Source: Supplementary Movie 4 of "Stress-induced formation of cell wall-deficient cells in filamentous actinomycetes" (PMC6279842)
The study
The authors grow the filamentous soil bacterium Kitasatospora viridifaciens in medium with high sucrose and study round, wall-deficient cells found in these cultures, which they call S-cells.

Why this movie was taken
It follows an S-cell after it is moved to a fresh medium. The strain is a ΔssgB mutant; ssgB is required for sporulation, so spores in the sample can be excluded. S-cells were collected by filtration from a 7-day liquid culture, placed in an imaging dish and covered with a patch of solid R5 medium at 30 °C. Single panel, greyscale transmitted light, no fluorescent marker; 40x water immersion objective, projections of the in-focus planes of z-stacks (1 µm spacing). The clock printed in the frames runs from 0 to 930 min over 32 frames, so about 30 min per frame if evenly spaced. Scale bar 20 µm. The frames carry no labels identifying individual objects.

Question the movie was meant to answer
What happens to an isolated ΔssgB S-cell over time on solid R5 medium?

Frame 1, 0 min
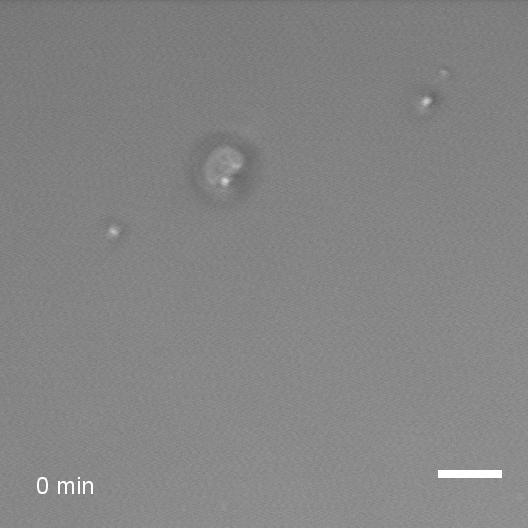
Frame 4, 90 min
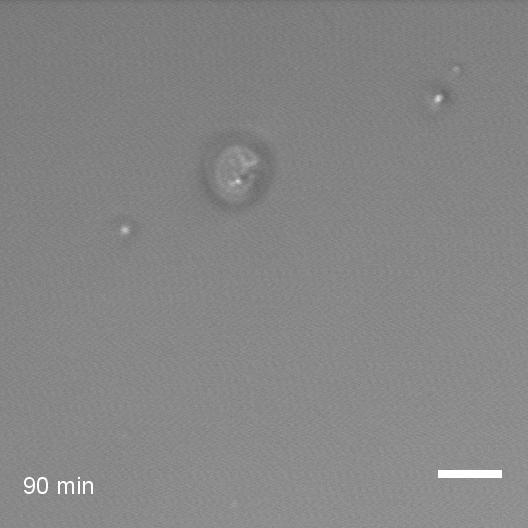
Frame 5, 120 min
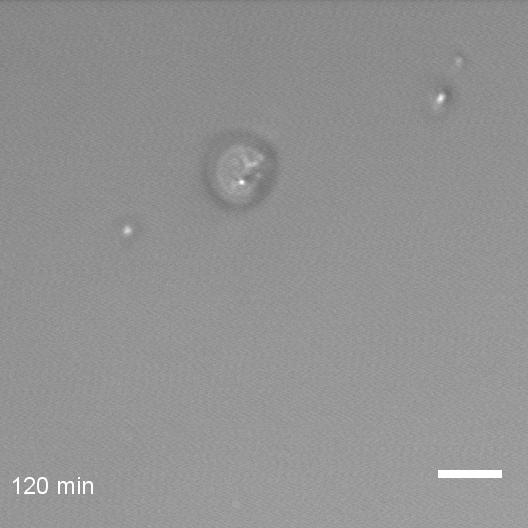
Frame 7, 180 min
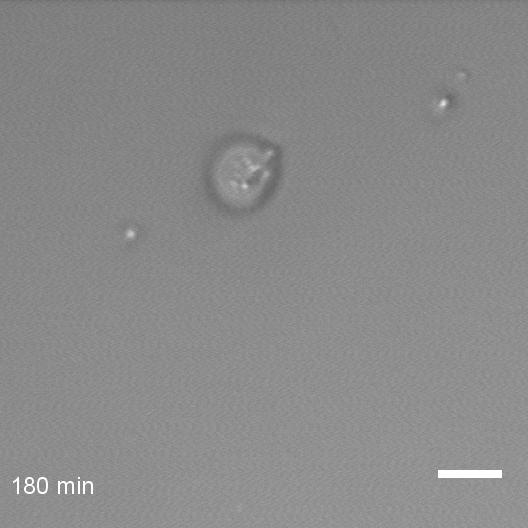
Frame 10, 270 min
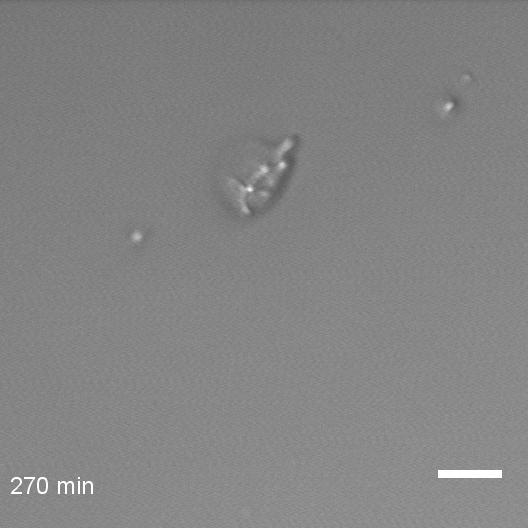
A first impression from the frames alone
The first hyphal axis is laid out inside the cell more than two hours before it reaches the margin. Seen: by 30-60 min a refractile arm lies above the indentation and a compact spot below it. By 120-150 min the arm is branched, and its end reaches the margin at 150 min and deforms it by 180 min. The first process continues the axis of this arm. Arms later radiate from the compact spot toward the lower margin and the opposite side, so the spot behaves as a hub. Inference: a narrow, perhaps walled, structure elongated within or against the S-cell and then pushed out, instead of the whole surface choosing a new pole at the time of emergence. It could be newly made wall on infolded membrane. It could also be a hyphal remnant carried inside or on the cell, which excluding spores does not rule out. This choice decides whether the movie shows de novo wall and polarity assembly.

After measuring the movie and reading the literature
Future filament already visible inside the round cell
In the only round bacterial cell filmed switching (1 of 1), the first filament grew out of a bright arm already visible within the cell's outline by 30-60 minutes; whether that arm was a leftover piece of filament or newly built wall was not tested.

First the limits. This is one cell in one movie (1 of 1), with no wall, membrane or polarity marker and no depth. Whether the early structure is old wall, new wall or a fold could not be tested.

The movie is used to show that a wall-deficient S-cell can return to mycelial growth. The question is whether its first hypha was laid out before it emerged.

Seen: after registration on debris, a compact bright spot is present from the first frame and moves about 0.3 um (SD) over 450 min. The lip of the notch at 0 min becomes a hypha-wide arm by 30-60 min (1.4-1.5 um; later processes 1.5-2.2 um). Its end is almost still for 90 min, advances at 3.3 um/h, passes the circle fitted to the cell edge between 150 and 180 min, and continues at 5.1 um/h as the first process.

Several measurements weaken the first reader's account. 'Inside' holds only in projection, and the early arm end already sits on the notch lip. Of four tips by 300 min, one continues the arm and one points at the spot; the lower one joins beside it, and the fourth starts from a later spot. The arm's second limb gives no visible process, a dim gap later separates arm and process, arm-base to spot distance varies from 5.5 to 8.5 um, and strict thresholds lose the advancing end in some early frames.

Between 180 and 210 min the body's contrast falls to background while debris contrast is unchanged, and extension continues. The legend of Fig 4j calls this collapse caused by outgrowth. That the hypha was a separate sealed unit is inference; fading is not proof of lysis.

The best explanation is a small hyphal remnant or walled patch that resumed growth (about 45%). The ssgB mutation excludes spores, not fragments; the cells were filtered through cloth and a 5 um membrane, without lysozyme according to the authors' response (decoded). A reviewer of the earlier wild-type movie raised contamination. New wall on infolded membrane (about 30%) and plain surface outgrowth with chance alignment (about 20%) remain open.

The nearest known result is fragment regrowth in Streptomyces (PMC5680176); what is left is its possible occurrence within an S-cell outline. The printed stills omit 30-180 min and I found no description of the arm. This does not refute switching, which has other support in the paper; it means this cell alone cannot demonstrate wall and polarity built from nothing.

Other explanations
(a) New wall built on infolded membrane or on wall patches in the S-cell (about 30%). For: other S-cells show internal membrane assemblies and patchy or detached wall (Figs 2, 4b,c); 90 min lag; the arm's shape is not rigid. Against: spot and lip already at 0 min, arm hypha-wide by 30 min.
(b) Ordinary surface outgrowth at the notch edge, with the arm a fold or granules by chance near its axis (about 20%). For: the arm end sits on the notch lip; dim gap between arm and process; one limb did not grow; projections lose depth. Against: the end passes step by step from arm to process at thresholds 15-22.
(c) Focus or projection artefact (about 5%). For: averaged in-focus planes, and how planes were chosen is not stated. Against: debris contrast steady across 180-210 min, spot SD about 0.3 um.

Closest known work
Nearest, opened: PMC5680176 (passages read): damaged Streptomyces hyphae survive at branch points and fragments regrow from one or several sites. Same: tips from a compact piece. Different: no S-cell. Left as new: the timing and position of such a structure within an S-cell outline before emergence, in one cell.
PMC6279842 (source, opened): same movie; reports switching and collapse, not the arm.
PMC3989771 (opened): B. subtilis L-forms rebuild rods without a wall template; says residual wall is hard to exclude in protoplasts.
PMC9500057 (opened): K. viridifaciens L-forms form internal vesicles by infolding; S-cells have internal membrane structures; no hyphae arising from them in the passages read.
PMC12585849 (opened): L-form reversion in this species needs DivIVA; no single-cell emergence in the passages read.
PMC12402492 (opened): S. coelicolor S-cells with wall patches read as remnants or regeneration sites; static images.
PMC7188733 (opened): protoplast regeneration, colony-level genetics.
PMC5123018, PMC3368840 (abstracts only): Listeria L-form internal vesicles as progeny.

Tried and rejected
Drift and scale change: rejected by debris registration. Repeated frames: every consecutive pair differs. Defocus at 210 min: unlikely, debris contrast unchanged. Wrong scale bar: unlikely, widths 1.4-2.2 um plausible for hyphae. Rigidity test by arm-base to spot distance: came out 5.5-8.5 um, does not support a rigid fragment, though the brightest point of the arm also shifts. Lower arm already present before 210 min: weak, not established. Spot as a hub for all processes: failed for the lower one. One width measurement (lower process, frame 14) failed and was dropped. Replication: none possible. Not run: an automatic tip tracker independent of my hand-drawn path, and a chance-alignment test against other interior features.

